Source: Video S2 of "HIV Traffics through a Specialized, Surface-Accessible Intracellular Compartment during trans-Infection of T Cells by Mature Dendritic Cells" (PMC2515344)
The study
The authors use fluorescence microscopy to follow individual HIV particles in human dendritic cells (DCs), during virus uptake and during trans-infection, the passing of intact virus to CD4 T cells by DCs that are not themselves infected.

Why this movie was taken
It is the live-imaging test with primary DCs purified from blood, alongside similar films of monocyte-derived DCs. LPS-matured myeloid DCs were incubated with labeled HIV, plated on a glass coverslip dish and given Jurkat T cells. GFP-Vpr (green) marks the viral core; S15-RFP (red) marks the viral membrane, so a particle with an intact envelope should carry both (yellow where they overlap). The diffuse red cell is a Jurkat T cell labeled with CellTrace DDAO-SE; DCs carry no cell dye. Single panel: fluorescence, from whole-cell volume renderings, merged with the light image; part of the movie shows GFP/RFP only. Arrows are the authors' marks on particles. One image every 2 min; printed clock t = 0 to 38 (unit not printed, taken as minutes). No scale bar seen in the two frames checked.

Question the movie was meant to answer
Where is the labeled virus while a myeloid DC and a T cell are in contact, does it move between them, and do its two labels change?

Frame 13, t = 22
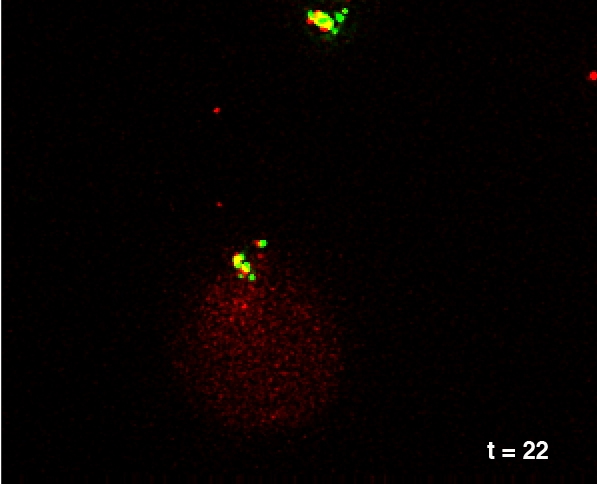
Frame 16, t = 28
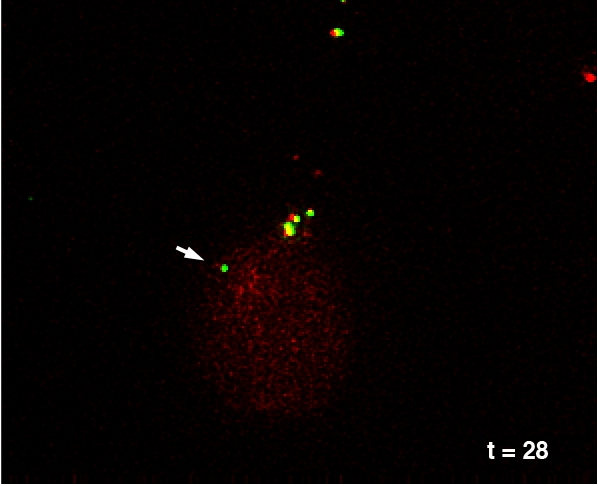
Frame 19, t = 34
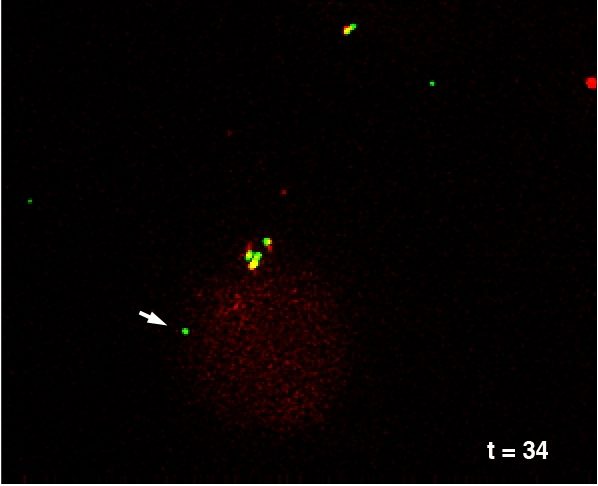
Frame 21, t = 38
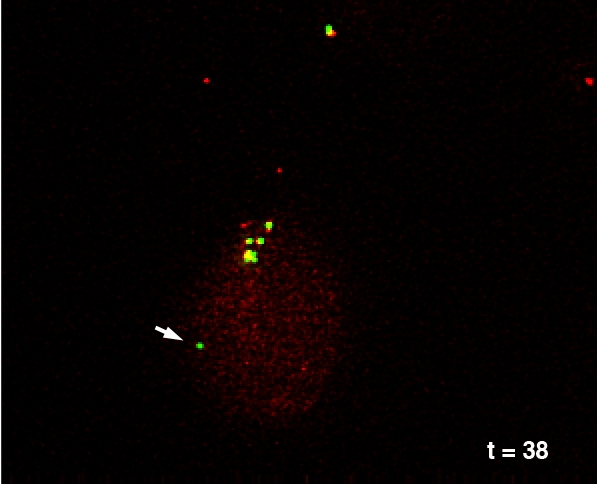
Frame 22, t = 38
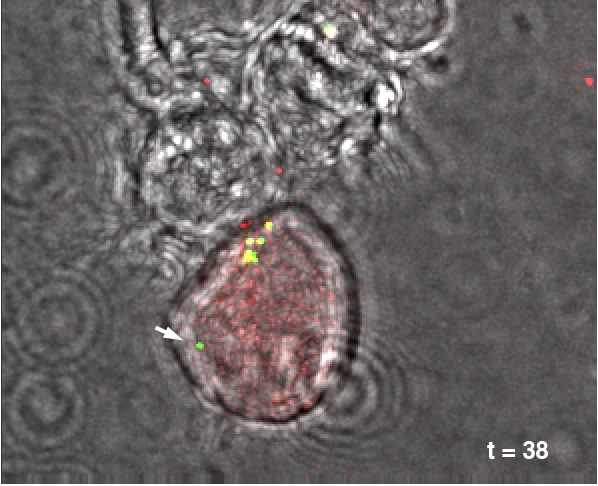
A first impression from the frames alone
One Vpr-positive particle leaves the synapse and travels far round the T cell in one persistent direction. Seen: the arrowed particle borders the group at t=24, is separate at t=26, and moves about 95 degrees round the T cell by t=38, mostly in one direction and in uneven steps (large ones at t=26-30 and t=32-34, little net movement at t=34-36). The T cell centre barely shifts and its dye-rich patch turns far less. Inference: the particle is bound to the T cell and carried by cortical flow, a ruffle or surface rotation. A thin DC veil or shallow endosome could look the same. Virus clearing the synapse and moving rearward on the target cell is not explained by the background.

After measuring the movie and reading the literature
Transferred HIV particle drifts around a T cell
One HIV particle leaving a dendritic cell contact crept about a quarter-turn round one T cell's edge in 12 minutes, but in two sister films a similar particle reversed or stalled, so one-way travel is not a rule.

What cannot be tested comes first. No movie here has an actin or membrane marker, an inhibitor, or a test of surface exposure, so why the particle moves, and on which side of the T cell membrane, is unknown.

What is seen is real but single. One HIV particle leaves the virus group between a myeloid dendritic cell and one Jurkat T cell and travels down the T cell's left side. About the T cell centre it turns 95 degrees from t=26 to t=38, in six steps of the same sign. Static specks exclude stage drift. Virus left at the contact keeps its angle, and the dye-rich patch does so until t=36, so rigid turning is unlikely. Several measurements cut the other way. The preceding step is +10 degrees; with it the sign test is no longer significant (6 of 7, p about 0.13). Relative to the contact virus the particle stalls at t=30-34. The patch turns 19 degrees in the last interval, like the particle. The reader's step pattern after t=32 is not reproduced.

The particle stays at the cell margin, and light images at t=28 (Fig 4D only) and t=38 place it inside the outline with no visible dendritic process reaching it. That favours attachment to the T cell, though a thin veil is possible because the dendritic contact slides down that flank by t=38. The red membrane label is at the bleed floor from t=26, but so are green-only specks off this T cell. The authors take the loss of red as fusion; these pixels do not prove it.

Sister movies repeat the travel but not the direction. In Video S3, 1 of 5 arrowed particles runs about 103 degrees in five minutes, then drifts back and hovers, while another on the same cell stays put. In Video S1, 1 of 2 goes out, returns almost to the contact and leaves again. Video S4 shows no transfer. Altogether 3 of 8 arrowed particles travel far, and 1 of those 3 runs one way after its departure. My best reading, about 55%, is attachment to the T cell with motion by its own cortex or membrane; this is inference.

The paper pictures this same particle as a transmission but does not describe its path. Virus drift with actin flow, HIV included, is established, and a filopodial speed of 0.01 um/s is close to the 9-13 nm/s estimated here. What remains new is one measured path of a known kind. Likely closer papers could not be opened.

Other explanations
1. Post-fusion core or virus in a shallow endosome moved inside the T cell (about 20%). For: red at the bleed floor from t=26; the authors read it as fusion; reversals in S1. Against: GFP-only specks also occur off this T cell, so loss of red does not prove entry; never moves far inward in projection. Test needed: surface wash or membrane dye; cannot be run.
2. Carried on a DC veil along the T cell (about 12%). For: frames 13-21 have no light image; the DC contact slides down the same flank by t=38. Against: at t=28, in Fig 4D only, no process visibly reaches it and it lies inside the outline. Thin veils would be missed. Test needed: DC membrane dye; cannot be run.
3. T cell rolling or surface rotation (about 8%). Against: patch and DC-side virus keep their angle until t=36; S3 particles move independently. For: the patch turns 19 degrees between t=36 and 38, matching the particle's last step; the patch is internal, so slip of the whole surface is not excluded in S2.
4. Linking error, membrane diffusion or drift (about 5%). Stage drift excluded by static specks. Membrane diffusion is not excluded: with the +10 step included, the sign test is not significant.

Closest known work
Nearest opened: PMC2515344 (source): same event, arrowed and pictured as transmission; no track, angle or direction in the passages read. Left as new: the measured path of 1 particle and its comparison with S1 and S3.
PMC2777510 (opened): review; diffusion, drift with retrograde actin flow and confinement are general virus motions; lists HIV-1 with actin-dependent drifts on filopodia and microvilli, diffusion and confinement. Same kind of motion; not on a T cell body after DC transfer in the passages read.
PMC3187690 (opened): review; receptor-bound retroviruses move by retrograde actin flow on filopodial bridges, quoted 0.01 um/s, close to 9-13 nm/s here. No movement round a target T cell in the passages read.
PMC3185721 (opened): live virological synapse review; capture of virus aggregates, no such path in the passages read.
PMC6334456 (opened): live Gag/Env transfer into target T cells; no such track in the passages read.
PMC10510587, PMC3297528, PMC6409670 (not opened, search text only): where HIV fuses; bears on inside versus outside.
Three PMC ids tried from memory (HIV synapse 3D video, DC-T cell 3D imaging, HIV in living cells) were not in the open collection, so a closer precedent may exist.

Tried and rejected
First script failed on a missing module. The first T cell mask failed on frame 14, a differently contrasted frame; its centre comes from the second mask, which was also smaller there. S3 peak lists also picked up noise and DC particles; only peaks at arrowed places were used. In S1 the T cell has no usable dye, so centres were read by eye; its upper arrowed particle jumps about 119 px in one interval and was not counted as a track. The dye edge falls too gradually to tell inside from outside. Rigid rotation tested with dye patch and virus spot: not supported before t=36, not excluded for the last step. The reader's step pattern after t=32 was not reproduced. Persistent one-way travel as a general property: rejected, 0 of 2 travellers elsewhere.

